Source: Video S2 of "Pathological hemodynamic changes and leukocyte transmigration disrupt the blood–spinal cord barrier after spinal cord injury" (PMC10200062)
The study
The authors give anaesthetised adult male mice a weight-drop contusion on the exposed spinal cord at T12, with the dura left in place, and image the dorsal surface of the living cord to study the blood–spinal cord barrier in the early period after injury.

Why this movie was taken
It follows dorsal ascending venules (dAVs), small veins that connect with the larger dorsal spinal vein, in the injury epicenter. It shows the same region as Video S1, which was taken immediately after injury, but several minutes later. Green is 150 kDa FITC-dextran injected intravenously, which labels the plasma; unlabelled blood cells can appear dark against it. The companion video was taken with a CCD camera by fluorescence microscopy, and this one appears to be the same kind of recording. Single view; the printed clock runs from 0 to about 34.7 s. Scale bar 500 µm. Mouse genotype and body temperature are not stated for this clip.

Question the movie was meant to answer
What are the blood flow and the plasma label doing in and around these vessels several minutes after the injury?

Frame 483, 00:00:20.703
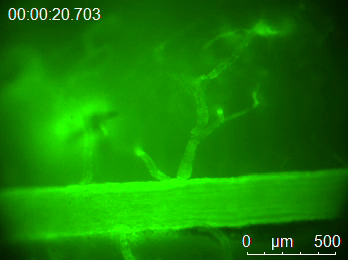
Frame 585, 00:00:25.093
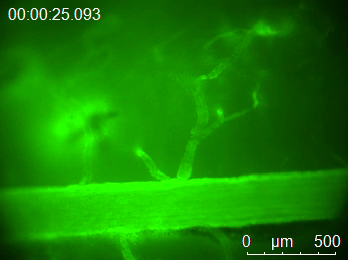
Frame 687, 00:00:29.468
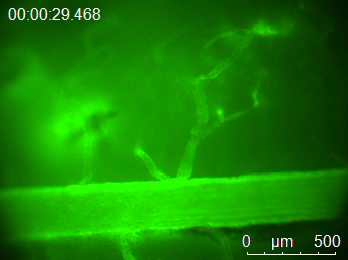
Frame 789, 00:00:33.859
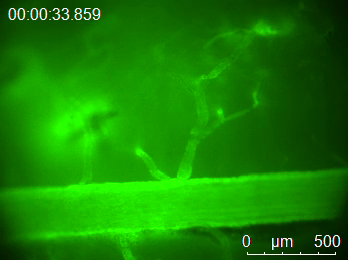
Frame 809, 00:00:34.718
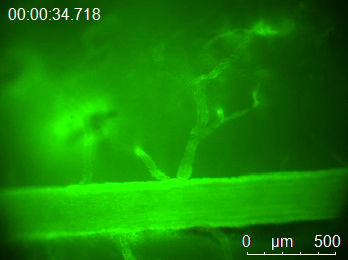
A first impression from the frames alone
A plasma-filled vessel fragment goes dark in steps and stays dark. Seen: the fragment is bright until about 19 s (close-up frames 416 and 439), weaker at 462-485, faint by 508-531, and still faint at the end. The notes record a gain and plateau first (17.4-19.3 s), then a loss of about a third of its contrast in a fraction of a second, then further loss until 22.5 s. Neighbouring vessels stay sharp, so general defocus is unlikely. Inference: a cell-poor segment, fed by plasma skimming or cut off from red cells, is invaded by unlabelled cells that then lodge. The fixed dark arms beside it may have formed the same way, so this could be a branch becoming blocked in real time. Collapse of the segment is the alternative.

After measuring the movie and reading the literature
Dimming vein branch is flowing, not blocked
In one small vein branch filmed minutes after a spinal cord injury, the sudden dimming is followed by visibly moving blood, so it is not a permanent blockage; the branch probably slowed, paused for about 13 to 15 seconds while full of bright plasma, and then restarted.

First the limits. This is one event in one branch of one clip, repeated in 0 of 3 other movies opened. Natural positive controls largely failed, and a stream at ordinary venule speed would be invisible here. The pause below is therefore inferred; movement after the dimming is shown.

The first reader saw a small bright vessel fragment at the head of the left venule dim at about 19 s and proposed a branch being plugged by cells. The dimming is real: local, about eleven times ordinary frame-to-frame noise at its sharpest (frames 451-453), and not focus, drift or a keyframe. Contrast falls from 39 (peak 50) to 17 without narrowing.

Its meaning is different. After the dimming, patterns travel downstream through the segment in 3 of 3 windows to the end of the clip, beyond shuffled data by two methods, at roughly 150-400 um/s. A plug would be dim and still; this is dim and moving.

What came before suggests a pause. At 0.3-4 s three streaks run down the segment at about 68 um/s, with no shuffle of 60 matching their direction contrast. Between 4 and 19.2 s, 0 of 4 windows show directed movement. Artificial flow added to the quiet data at 130-270 um/s and moderate contrast was found in 71-92% of trials, so flow like the later flow would probably have been seen. From 17.3 s a bright patch creeps downstream. At 19.4 s a dark front enters at the dark-arm end; label partly returns at 20.6 s, then a second front follows.

The best reading, about 70%, is that the branch slowed, nearly stood still with a plasma-rich column, and was flushed by blood with more unlabelled cells. The main rival, about 22%, is a fast stream replaced by slower cell-rich flow: the test finds almost nothing at or above 800 um/s, nor at 10 um/s. The axial pattern persists at 14-18.5 s but not at 9-14 s, so a fixed column is not demonstrated throughout. Cell identity and cause are untested.

The source paper says stasis here is relieved as flow accelerates, citing this movie, so restart is its stated kind of event. Figs 1, 4, 5, 6, S1 and S4 do not show this branch. Stop-start stalls are described in brain capillaries, and post-traumatic plugs there clear over minutes. What may be left as new is a renewed, seconds-long pause in a spinal venular branch during the recovery clip.

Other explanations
Cells lodge and block the branch (first reader), about 3%: a dark front does enter, but 3 of 3 late windows show downstream movement.
Fast stream, cell-poor or at ordinary venule speed, at 4-17 s, later replaced by slower cell-rich flow (plasma skimming or a change of feeding vessel; no pause), about 22%: not excluded, since the test is blind at >=800 um/s. Against: slow streaks just before, creeping patch just before the front, persistent pattern at 14-18.5 s.
Collapse or constriction, about 1%: width does not fall, darkening travels.
Defocus, drift, bleaching or compression, about 1%: neighbours sharp, drift small, no keyframe at the step, background slowly rising.
Rerouting between branches could be the cause of a pause; a point near the junction with the left venule dims by about 5 levels, but the path is unresolved.

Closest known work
Nearest: PMC10200062 (source, opened): same movie, stasis relieved by recirculation. Left as new: a time course for one branch that still flowed at the start, probably paused, and flowed again.
PMC10495839 (opened at passages): brief capillary stalls in brain, recognised by an unchanging intensity pattern until flow resumes; differs in vessel type and no spinal injury.
PMC7077429 (opened at passages): after mild brain injury, microthrombus-like red-cell plugs in capillaries for about 10-30 min, then reperfusion; differs in organ, vessel and duration.
PMC13681361 (review, opened at passages): transient and intermittent stop-start stalling and plasma skimming in capillaries after brain injury.
PMC11014502 (opened at passages): imposed clot of a spinal surface venule, no spontaneous restart in passages read.
PMC4437044 (opened at passages): flow velocity falls progressively after SCI; no seconds-scale restart in passages read.
PMC12340613, PMC2033822 (search abstracts only): capillary stalls; intermittent flow and stasis in tumour venules.

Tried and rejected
Defocus, drift, keyframes, duplicates; collapse; permanent lodging. Dropped: a flickering link from fragment to left venule (too weak); the claim of steady acceleration (grid-dependent). The first S1 fluctuation map was invalid because of a blank final frame (580); redone without it. Natural positive controls mostly failed (stub, central venule), so an injection test was run to set the detectable range. In that check the off-vessel line was flagged in 2 of 9 windows, the left venule in 2 of 9 and the stub in 1 of 9 at the 0.05 level, all with small contrasts (<=0.11). S1 and S3 event scans were not followed up.

